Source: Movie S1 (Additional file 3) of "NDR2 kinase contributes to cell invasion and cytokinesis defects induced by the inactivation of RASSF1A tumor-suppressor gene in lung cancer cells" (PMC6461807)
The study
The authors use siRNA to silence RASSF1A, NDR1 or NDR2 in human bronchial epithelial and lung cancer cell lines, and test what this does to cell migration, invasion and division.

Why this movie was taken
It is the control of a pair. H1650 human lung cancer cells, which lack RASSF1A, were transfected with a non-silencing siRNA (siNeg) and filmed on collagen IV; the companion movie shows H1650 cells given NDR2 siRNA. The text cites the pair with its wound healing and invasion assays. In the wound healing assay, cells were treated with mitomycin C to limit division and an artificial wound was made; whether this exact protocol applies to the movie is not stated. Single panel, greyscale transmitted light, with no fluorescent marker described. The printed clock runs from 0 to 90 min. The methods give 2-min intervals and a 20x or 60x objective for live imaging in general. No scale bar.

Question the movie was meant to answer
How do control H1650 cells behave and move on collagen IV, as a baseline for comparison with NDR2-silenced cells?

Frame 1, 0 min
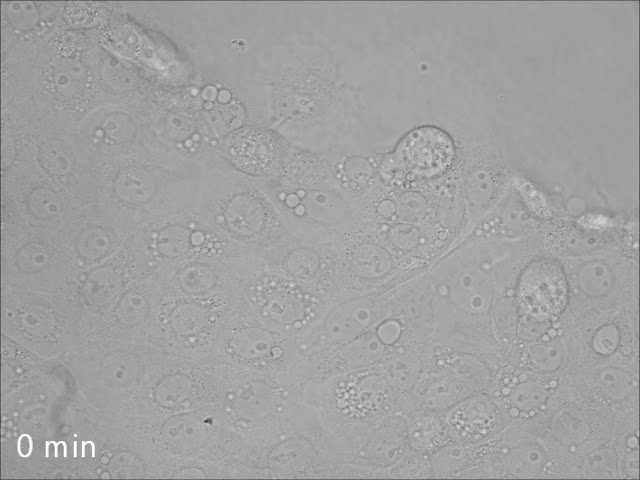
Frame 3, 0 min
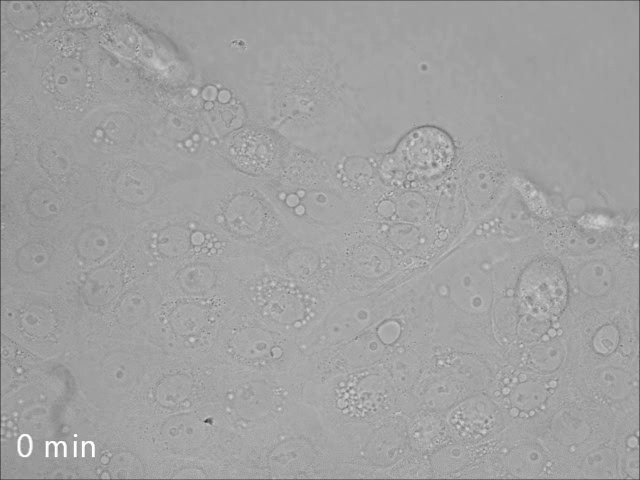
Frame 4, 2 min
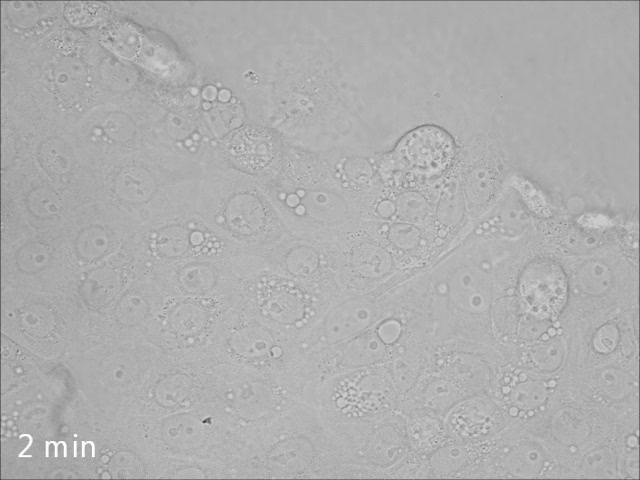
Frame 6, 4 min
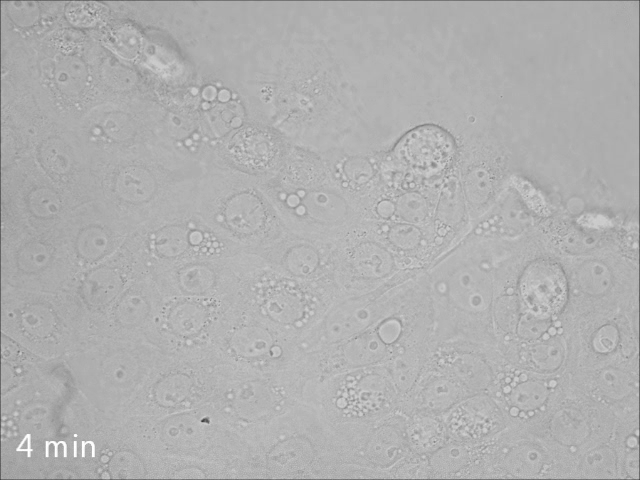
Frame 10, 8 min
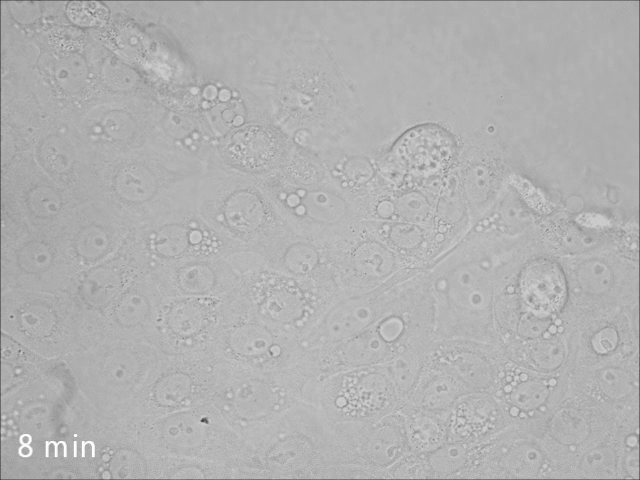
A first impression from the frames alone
Nuclei probably rotate as the sheet creeps, and two neighbours turn in opposite directions. In the well-spread nucleus, the dark nucleolar patch goes from the lower-left part early on, to the left by about 42 min, to the left or slightly upper-left by 90 min. Meanwhile a cytoplasmic droplet on the same flank slips the other way relative to the nucleus. In the neighbouring droplet-ringed nucleus, the nucleolar streak starts nearly level and tilts the opposite way by 54-90 min. The large droplet and its satellites swing round with it, from the lower-right flank toward the upper-right. Opposite senses rule out stage or camera rotation. Nuclear rotation is known in migrating and sheared cells, where dynein and actin flow apply torque through LINC complexes. Here it would be a readout of cytoskeletal torque or of shear between neighbours that translation tracking misses. The notes follow nuclear displacement only. Focus-dependent nucleolar contrast is the main alternative.

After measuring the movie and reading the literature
A few nuclei slowly turn in migrating cells
In one 90-minute movie of a creeping lung cancer cell sheet, four nuclei, including the two flagged neighbours, turned by about 33 to 68 degrees on two internal landmarks, three anticlockwise and one clockwise, which is an example of a known behaviour.

Control H1650 cells creep into a cell-free area as a sheet. The first reader saw nucleoli in two neighbouring nuclei swing round in opposite senses. Both swings are in the pixels.

A caution comes first. Matching nuclear texture between frames can report a turn that is not there: in one nucleus it gave 26 degrees while the line joining its two nucleoli turned only 6, and in another 66 against zero. I therefore count only turns shown by two landmarks. No z-stack exists, so the reader's own decisive test cannot be run.

By that standard, 4 of 9 nuclei turned by at least 20 degrees and three of these went anticlockwise. The cleanest swings 68 degrees with its two nucleoli at almost constant spacing. The droplet-ringed nucleus (B) turns 37-40 degrees anticlockwise. The well-spread nucleus (A) turns 33-41 degrees clockwise. A's main nucleolus moves 74 degrees about the outline centre, but its second nucleolus moves the other way, so A also rolls or rearranges inside. Four others by registration alone also reach 20 degrees and remain unconfirmed.

Focus is unlikely to be the whole story: spacing is steady in two of these nuclei, and A's angle does not jump at the focus and brightness change. Four nuclei in the same field turn 0-6 degrees, which excludes camera rotation. Imposed rotations are recovered for both nuclei and surrounding rings.

The surrounding cytoplasm turns much less than the nucleus in 3 of the 4 confirmed cases. In B it follows by about 15 degrees, with its droplets turning 14-28, so B is partly a whole-cell turn.

The opposite senses of A and B carry no evident meaning. In registration signs, 14 of 26 neighbour pairs oppose, as chance predicts; that test is weak, because many turns are near zero. Torque through dynein, actin or LINC complexes, and shear between neighbours, are untested. In the NDR2-silenced companion, 2 of 10 nuclei passed the checks with turns above 20 degrees, by registration only.

The source paper, in the text, figures and supplements I checked, does not mention nuclear rotation. The phenomenon is known: isolated Caco-2 nuclei rotate at about 50 degrees per hour, always clockwise, and a review describes rotation of round nuclei in slow cells. What is left is a modest new setting, in four nuclei of one movie.

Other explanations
1) Focus: different nucleoli or lobes entering focus. For: A's main patch changes shape, its second nucleolus goes from streak to dots, nucleus 17's second nucleolus fades at times. Against: constant spacing in B and 17, and no jump in A at refocus. About 5% as the whole explanation for B and 17, about 15% for A. The decisive z-stack test cannot be run on this file.
2) Out-of-plane roll or internal shift of nucleoli. For: in A both nucleoli shift toward the margin inside the outline, and they disagree in sense about the centre. Likely (about 65%) as a contributor in A, about 10% as its only cause.
3) Registration or tracking error. Shown in 25 and 15; could account for some of the four registration-only nuclei. It does not explain the four with two-landmark support.
4) Stage or camera rotation. Excluded: 0-6 deg in four nuclei beside 68 deg in another.
5) Passive whole-cell turning or shear. Explains part of B (ring +15, droplets +14 to +28). Does not match 17 (ring -1) or A (thin ring +2). Nucleus-ring correlation rho 0.37, p=0.065.
6) Geared neighbours. No support (14 of 26 pairs); about 5%.

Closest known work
PMC12387757 (eLife 2025, passages read): nuclei of isolated Caco-2 carcinoma cells rotate at about 50 deg/h, followed by nuclear texture in DIC. Same: label-free landmarks, epithelial carcinoma, similar speed (nucleus 17 about 45 deg/h; A 22-27 deg/h by two-nucleolus line). Different: those cells are isolated and non-migrating, all turn clockwise, cytoplasm turning the same way; here a migrating sheet, three of four confirmed turns anticlockwise and one clockwise, and in three of four the perinuclear ring turns much less. The same paper cites MDCK cells in 3D turning either way, so mixed direction is not new in itself.
PMC6527386 (review, passages read): rotation of round nuclei in slow, less motile cells; nuclear positioning through microtubule motors, actin and LINC.
PMC13224763 (opened): no match for rotat.
From memory only, searched and not found: primary papers on dynein-driven and actomyosin-driven nuclear rotation in fibroblasts.
Left as new: only the setting, H1650 cells in a migrating sheet, in four nuclei of one movie.

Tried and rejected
Field-wide claim from registration alone: narrowed after nuclei 25 and 15 disagreed with their two-nucleolus lines. Blob axis of A's main nucleolus jumps; orientation of the nearly round ellipse not usable. A with the main nucleolus masked: low ZNCC. Sites 8, 13, 15, 26 and 28 dropped (28 tracked droplets; 26 had no clear nucleus at the end; 8, 13 and 15 were inconsistent or poor). Handedness: 13 anticlockwise and 12 clockwise by registration sign, many near zero; too few confirmed turns (3 and 1) to test. siNDR2 difference: null but weak, one movie. Nucleus 27's ring (-13 thin, -4 wide, ZNCC about 0.6) is unreliable.

